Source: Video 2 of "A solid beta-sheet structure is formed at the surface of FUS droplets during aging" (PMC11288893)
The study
FUS is an RNA-binding protein that phase separates into liquid droplets in vitro, and such droplets can change their material state over time (maturation). The authors follow droplets of the purified FUS N-terminal domain (residues 1-267) over days to months with NMR, Raman spectroscopy and microscopy.

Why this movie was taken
It is one of a pair of mechanical tests, with and without RNA; this one is with RNA. There are no cells. Droplets were made by diluting protein to 100 µM in buffer without agarose and aged for 1 month at room temperature; poly-uridine (PolyU) RNA was then added to 0.1 mg/ml. A glass micropipette with a 5 µm tip, coated with BSA inside and outside to prevent clogging and adhesion, applies suction (pressure difference 820 Pa) to a droplet. Single bright-field view, no fluorescent marker. Scale bar 10 µm. The frame interval is not stated.

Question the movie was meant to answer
How does an aged FUS droplet respond to suction when PolyU RNA is present, and what does this show about its material state in the interior and at the edge?

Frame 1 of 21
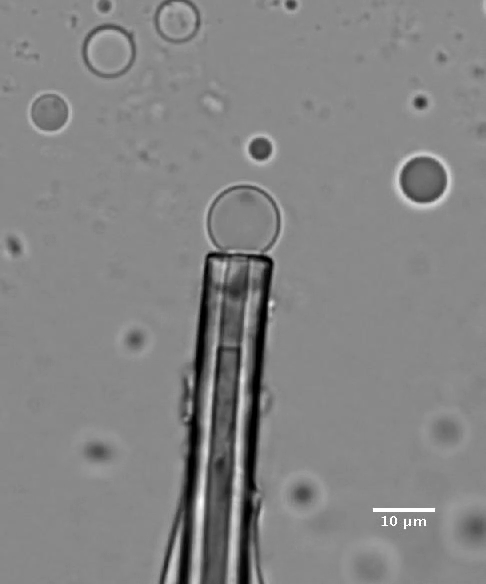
The system is a condensate of the FUS N-terminal domain in buffer: a dense protein phase held together by many weak contacts, especially among tyrosines of the low-complexity region and arginines of the RGG segment. While those contacts keep breaking and re-forming, the protein flows and interfacial tension rounds it into a sphere. With ageing, contacts can become long-lived, often as β-sheet-rich assemblies, and in other work on FUS this conversion can begin at the interface. PolyU probably binds the arginine-rich segment and could change the network, the surface or both.

Suction tests this directly. A liquid should keep flowing into the pipette once the pressure exceeds the capillary resistance, an elastic gel should stop at a limited deformation, and a stiff skin around a fluid core should wrinkle, buckle or collapse as the core drains.

Here a droplet about 11–12 µm across seals the pipette mouth. A sharp boundary crosses the bore about 15 µm inside, probably the front of protein already drawn in, though one frame cannot prove it. The part outside remains round and smooth, without folds, and neighbouring droplets are also round. Roundness alone cannot separate a liquid from a droplet that set after rounding; the coming deformation must do that.

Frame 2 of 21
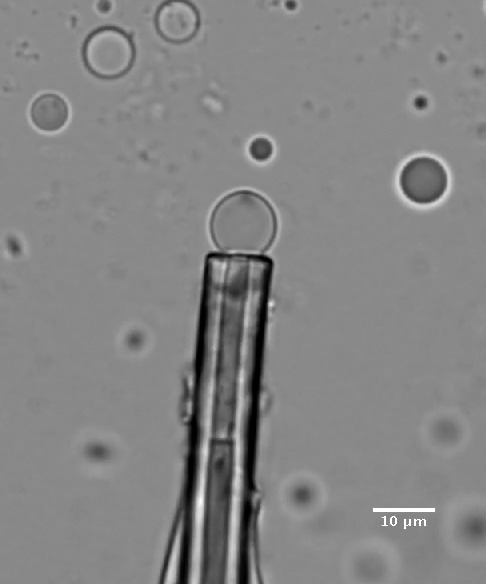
The droplet is flowing into the pipette as a viscous liquid. The boundary in the bore moves from about 15 to 30 µm behind the tip while the part outside shrinks from about 11.7 to 10.7 µm across. The lost volume, roughly 200 µm³, is about what a 15 µm length of this narrow bore would hold, given the uncertain bore width. This supports the earlier guess that the boundary is the leading edge of aspirated protein.

A tongue many bore widths long and still lengthening argues against a stiff, permanently crosslinked interior. Most FUS contacts must be able to break and re-form under load, even after a month.

The edge behaves like a fluid too: the outside surface loses about 15% of its area yet stays round and smooth, where a rigid shell should wrinkle or dent. PolyU probably softened or prevented such a shell, but that needs the RNA-free test. A thin, compliant skin remains possible at this modest shrinkage.

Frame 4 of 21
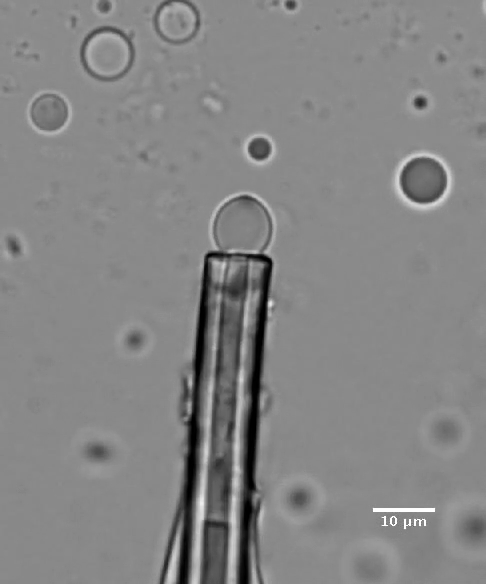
The droplet keeps flowing, and its far pole now seems to be held in place. The protein front advances from about 30 to 43 µm behind the tip while the outside part narrows from about 10.7 to 9.6 µm across, so material is still draining from droplet to bore.

The front moves about 3 µm, then about 10 µm, and the outside part loses volume in the same small-then-large steps. A neighbouring droplet that is only drifting also moves little, then more. Unequal time gaps between frames therefore explain the uneven flow better than pinning in the bore or a stiffening core.

Outside, the droplet becomes slightly egg-shaped, with a blunt, dark point at the pole away from the pipette. A faint dark spot has lain inside the outline there since the start and stayed fixed while the pole retreated toward it; the outline has now reached it. The spot is probably a particle or a patch of protein stuck to the glass that pins the surface. A free fluid interface would stay a spherical cap, so a compliant skin of longer-lived FUS contacts is the alternative. The surface has lost about a third of its starting area without a wrinkle, which does not favour one.

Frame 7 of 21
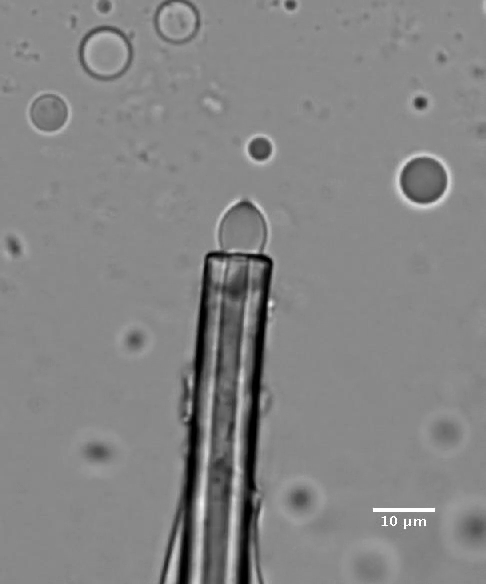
The core drains as a liquid while the far pole stays held, so the remaining droplet is drawn into a cone. There is no elastic stop: the front advances about 3 µm, then about 7 µm to the last visible stretch of the bore, and has since passed out of view. The part outside has lost roughly 40% of its volume.

It does not shrink evenly. Its width falls from about 9.6 to 7.7 µm, but its length only from about 9.5 to 8.6 µm, because the dark tip stays at the spot that the pole reached earlier. A free liquid would flatten such a point, but a liquid tethered to a small patch is pulled into just this shape between the patch and the pipette mouth. Tethering is therefore the simpler reading, since the spot was there before the tip formed. A skin of longer-lived FUS contacts, thickest at that pole, could also hold a point and cannot be excluded.

The flanks stay smooth although about half of the droplet's starting surface area is gone. A stiff shell that could not flow would have had to wrinkle or dent to lose so much area, so the edge is either fluid or a very soft layer that flows into the bore with the core.

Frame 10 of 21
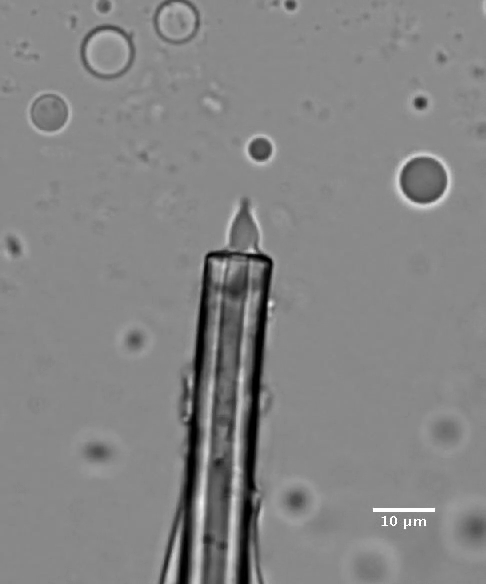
Most of the droplet has now flowed into the pipette, leaving a small bridge between the mouth and the held far pole. The part outside narrows from about 7.7 to 5 µm, losing about two thirds of its volume or slightly more, yet its length holds at about 9 µm and the far tip does not retreat. The cone first sharpens to a point, then its flanks turn inward into a teardrop ending in a thin dark thread.

A liquid fixed at both ends and drained from one necks in this way: as its volume falls, interfacial tension draws the surface inward near the smaller attachment. The dark spot at the far pole has not moved since the start, so it probably marks that attachment. Skin folding onto itself as the core leaves could also make a thread, but no wrinkle or crease appears on the flanks.

At the base, small flared feet appear on the pipette rim, as if material clings there despite the BSA coating. They could be stickier, older FUS from the droplet's edge, or simply protein wetting the glass. The fate of the thread should help decide, since a liquid neck ought to break.

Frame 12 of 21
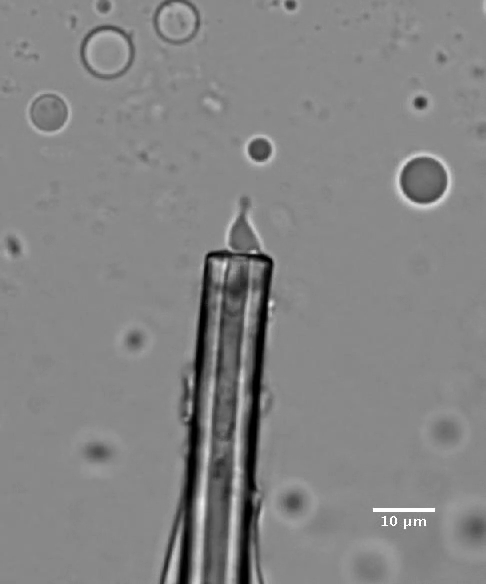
The remnant outside drains much more slowly and mainly changes shape, necking between its body and the held far pole. It loses about a quarter of its volume, after about two thirds in the previous stretch; its widest part stays near 5 µm and its length near 9 µm. The thread thins, leaving a small round knob at the far end and a plumper pear shape against the pipette.

This is how a liquid bridge approaches pinch-off: interfacial tension squeezes the thin neck and pushes fluid both into the body and into a bead at the attachment. The knob does not retract, which fits an anchored far pole. Compacted, crosslinked FUS in the knob would also stay, so its persistence alone does not identify a skin.

In the bore, specks move farther from the tip and a new curved boundary appears about 9 µm behind the mouth. Suction is still moving material, but buffer is probably slipping past the remnant, whose base has lost a flared foot on one side. That weakens the pull on the remnant, so its slower drainage need not mean a stiffer core.

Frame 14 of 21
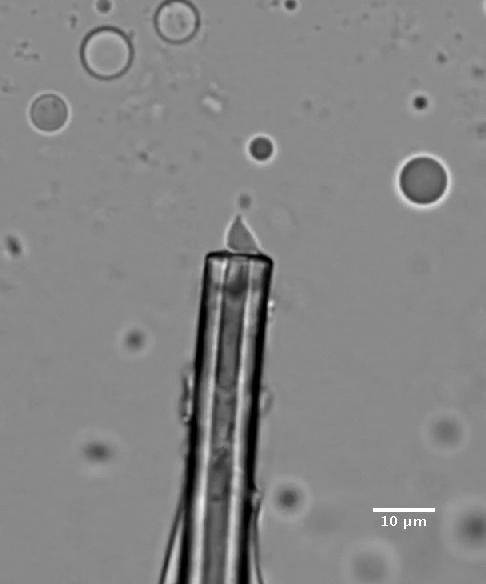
The thread joining the far knob to the body has broken, so part of the droplet has separated instead of draining. It is still joined in frame 13 and parted in the current frame, where the body's apex stands about 6 µm from the rim. Pinch-off with retraction is liquid-like, because interfacial tension severs thin necks, and it shows that no tough skin joined the two parts.

The knob stays put on release, as a bead anchored at the far pole would. The body is still a leaning cone. The break may be too recent for it to have rounded, and adhesion at one side of the rim could hold it over; a slow-yielding surface layer is also possible.

Inside the bore, the new boundary advances from about 9 to 13, then 22 µm behind the mouth, outpacing the specks ahead. The remnant outside loses only a few cubic micrometres, far too little to supply this, so buffer is probably leaking past it and fingering through more viscous protein. The stretch behind the boundary is also as dark as the buffer-filled bore was before protein reached it. The remaining cone is therefore poorly tested by suction.

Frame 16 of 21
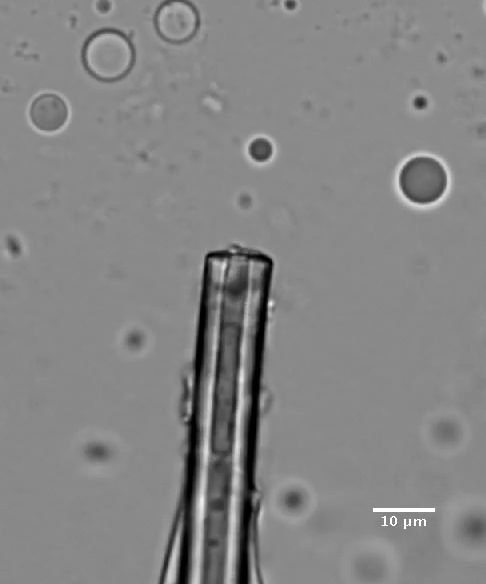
The last of the droplet collapses onto the pipette mouth as suction and leaking buffer empty it. The cone drops from about 6 to 4 µm in frame 15, turning pale, with its apex open between two thin flank lines. By the current frame only a crumpled scrap, about 1 µm high, clings to the rim.

The angular, hollow look is the best hint so far of a thin surface layer, because a simple liquid would usually leave a smooth cap or film. It rests on one frame of a remnant of a few micrometres, and a liquid film stretched between the rim and the inflowing buffer could look alike. Any layer must be thin and weak, since it gives way at once. The detached knob stays put, as an anchored bead would.

In the bore, a discrete slug about 20 µm long has separated from the mouth, its front moving from about 22 to 32 µm behind it and a rear edge now visible near 11 µm. The slug is as dark as the bore was when it held only buffer, and darker than the protein ahead. It is therefore probably the buffer finger, now closed off from behind by pale material drawn in from the collapsed remnant.

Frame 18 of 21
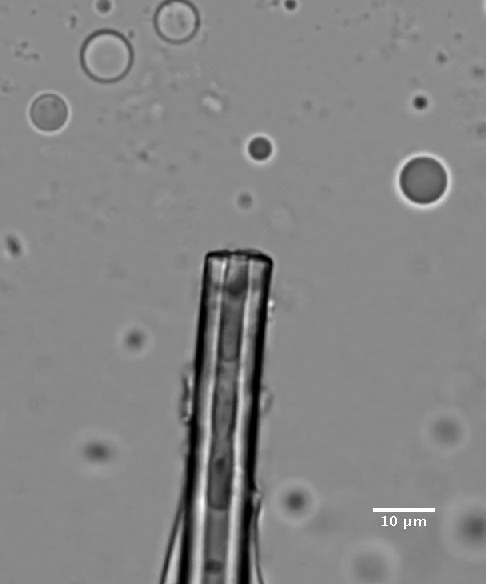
The pipette now clears its mouth, so hardly anything in this droplet was stiff enough to block the narrow bore. The crumpled scrap shrinks until at most a faint film remains on the rim, and was probably sucked in, since no freed fragment is seen nearby. If it was a surface layer, it was thin and soft; the knob remains where it was left.

Inside, the first slug's front advances about 3, then 6 µm, to about 41 µm behind the mouth, and a second slug of the same darkness follows to about 17 µm. The scrap is far too small to supply this second slug, so buffer is entering freely. The pale gap between the two, about 4 µm long at first, holds about as much material as the collapsed remnant did, so it is probably that protein, now a plug in the bore.

The first slug's sides become wavy where specks have sat on the wall since protein first passed, so residue held there probably deforms it. The slug's rear also moves little in the first step and the drifting neighbour droplet hardly moves, so a shorter time gap, not pinning at a speck, explains the front's small first step.

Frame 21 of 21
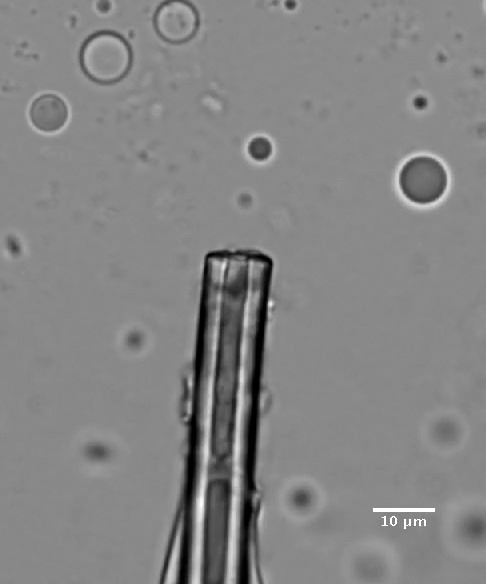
Little droplet protein is left at the mouth, so suction now mostly drives separated columns of buffer and protein up the bore. The second slug's front advances from about 17 to 33 µm behind the mouth, while the first keeps a length of nearly 20 µm until its front leaves view. The first slug's pointed rear becomes smooth and blunt, as interfacial tension would do at a fluid boundary with the pale protein plug, about 4 µm long, behind it.

The waviness stays in place: the first slug straightens beyond that stretch, and the second becomes irregular there, narrowing at the fixed speck. This supports uneven material held on the wall and says little about the aged protein's stiffness.

The knob stays put, on the spot visible before suction deformed the droplet. Overall, nearly the whole of this month-old droplet flowed into the pipette without an elastic stop, and its outline stayed smooth until only a small remnant was left. The edge therefore behaved mostly as a fluid; a thin, weak layer is hinted at only in the final collapse. This is what one would expect if PolyU keeps the edge from hardening, but that needs comparison with a droplet without RNA.

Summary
This condensate of the FUS N-terminal domain is held together by weak, reversible contacts, and suction tests how fast they rearrange. The frame interval is unknown and uneven: every second step is longer, as a drifting neighbour droplet also shows, so stop-and-go flow should not be read as pinning. In frames 1–4 the droplet outside narrows from about 11.7 to 9.6 µm while the protein front advances from about 15 to 43 µm into the bore, and by frame 7 it has left view. The interior therefore flows without an elastic stop. By frame 4 the far pole reaches a fixed dark spot and stops there. The outside part is then drawn into a cone by frame 7, a teardrop by frame 10 and a pear with thread and knob by frame 12, and the thread breaks by frame 14. The remnant collapses in frames 15–16, and its scrap has almost gone by frame 18. Buffer columns with a short protein plug between them then move up the bore to frame 21, while the knob stays put.

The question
Largely answered for this droplet. With PolyU present the interior is a viscous liquid after a month: frames 1–7 show a tongue many bore widths long, still lengthening. Viscosity cannot be given without the frame interval. The edge also behaves mostly as a fluid: the outline stays smooth while about half the surface area is lost by frame 7, a neck pinches off, and the remnant enters a narrow bore. The cone and teardrop are better explained by a liquid tethered at its far pole than by a skin. Only the angular collapse in frames 15–16 hints at a thin, weak layer. In the paired RNA-free movie the core also drains, but after losing about a fifth of its area the droplet wrinkles, then crumples into a bag that stays on the pipette mouth to the end. The contrast supports a solid shell around a liquid core without RNA, and PolyU preventing or softening that shell. It rests on one droplet each, of different size (about 28 against 12 µm).

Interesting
First, the knob remains where a faint dark spot already lay within the droplet's outline in frame 1. A particle or adhesion on the glass probably anchored the droplet and shaped the cone, thread and knob. I am fairly confident. Focusing through the droplet, or repeating the test on one lifted clear of the glass, would check this.

Second, PolyU was added after the month of ageing, so if this droplet had already grown a shell, RNA must have loosened it. In other work RNA enters FUS LC-RGG1 condensates, lowers their density and speeds motion, yet hastens fibril formation when droplets are suspended in buffer (PMC13749372), so fluidising is not guaranteed to last. Confidence is moderate to low. Aspirating droplets of one batch and size before and at set times after adding PolyU, with Raman imaging for β-sheet at the edge, would test it.

Third, flared feet and the last scrap cling to the rim despite the BSA coating, and the scrap looks folded. A trace of stickier, longer-lived FUS may survive at the edge, though a wetting liquid film could look similar. Confidence is low. Labelled protein and RNA, and faster imaging of the final collapse, would separate these.

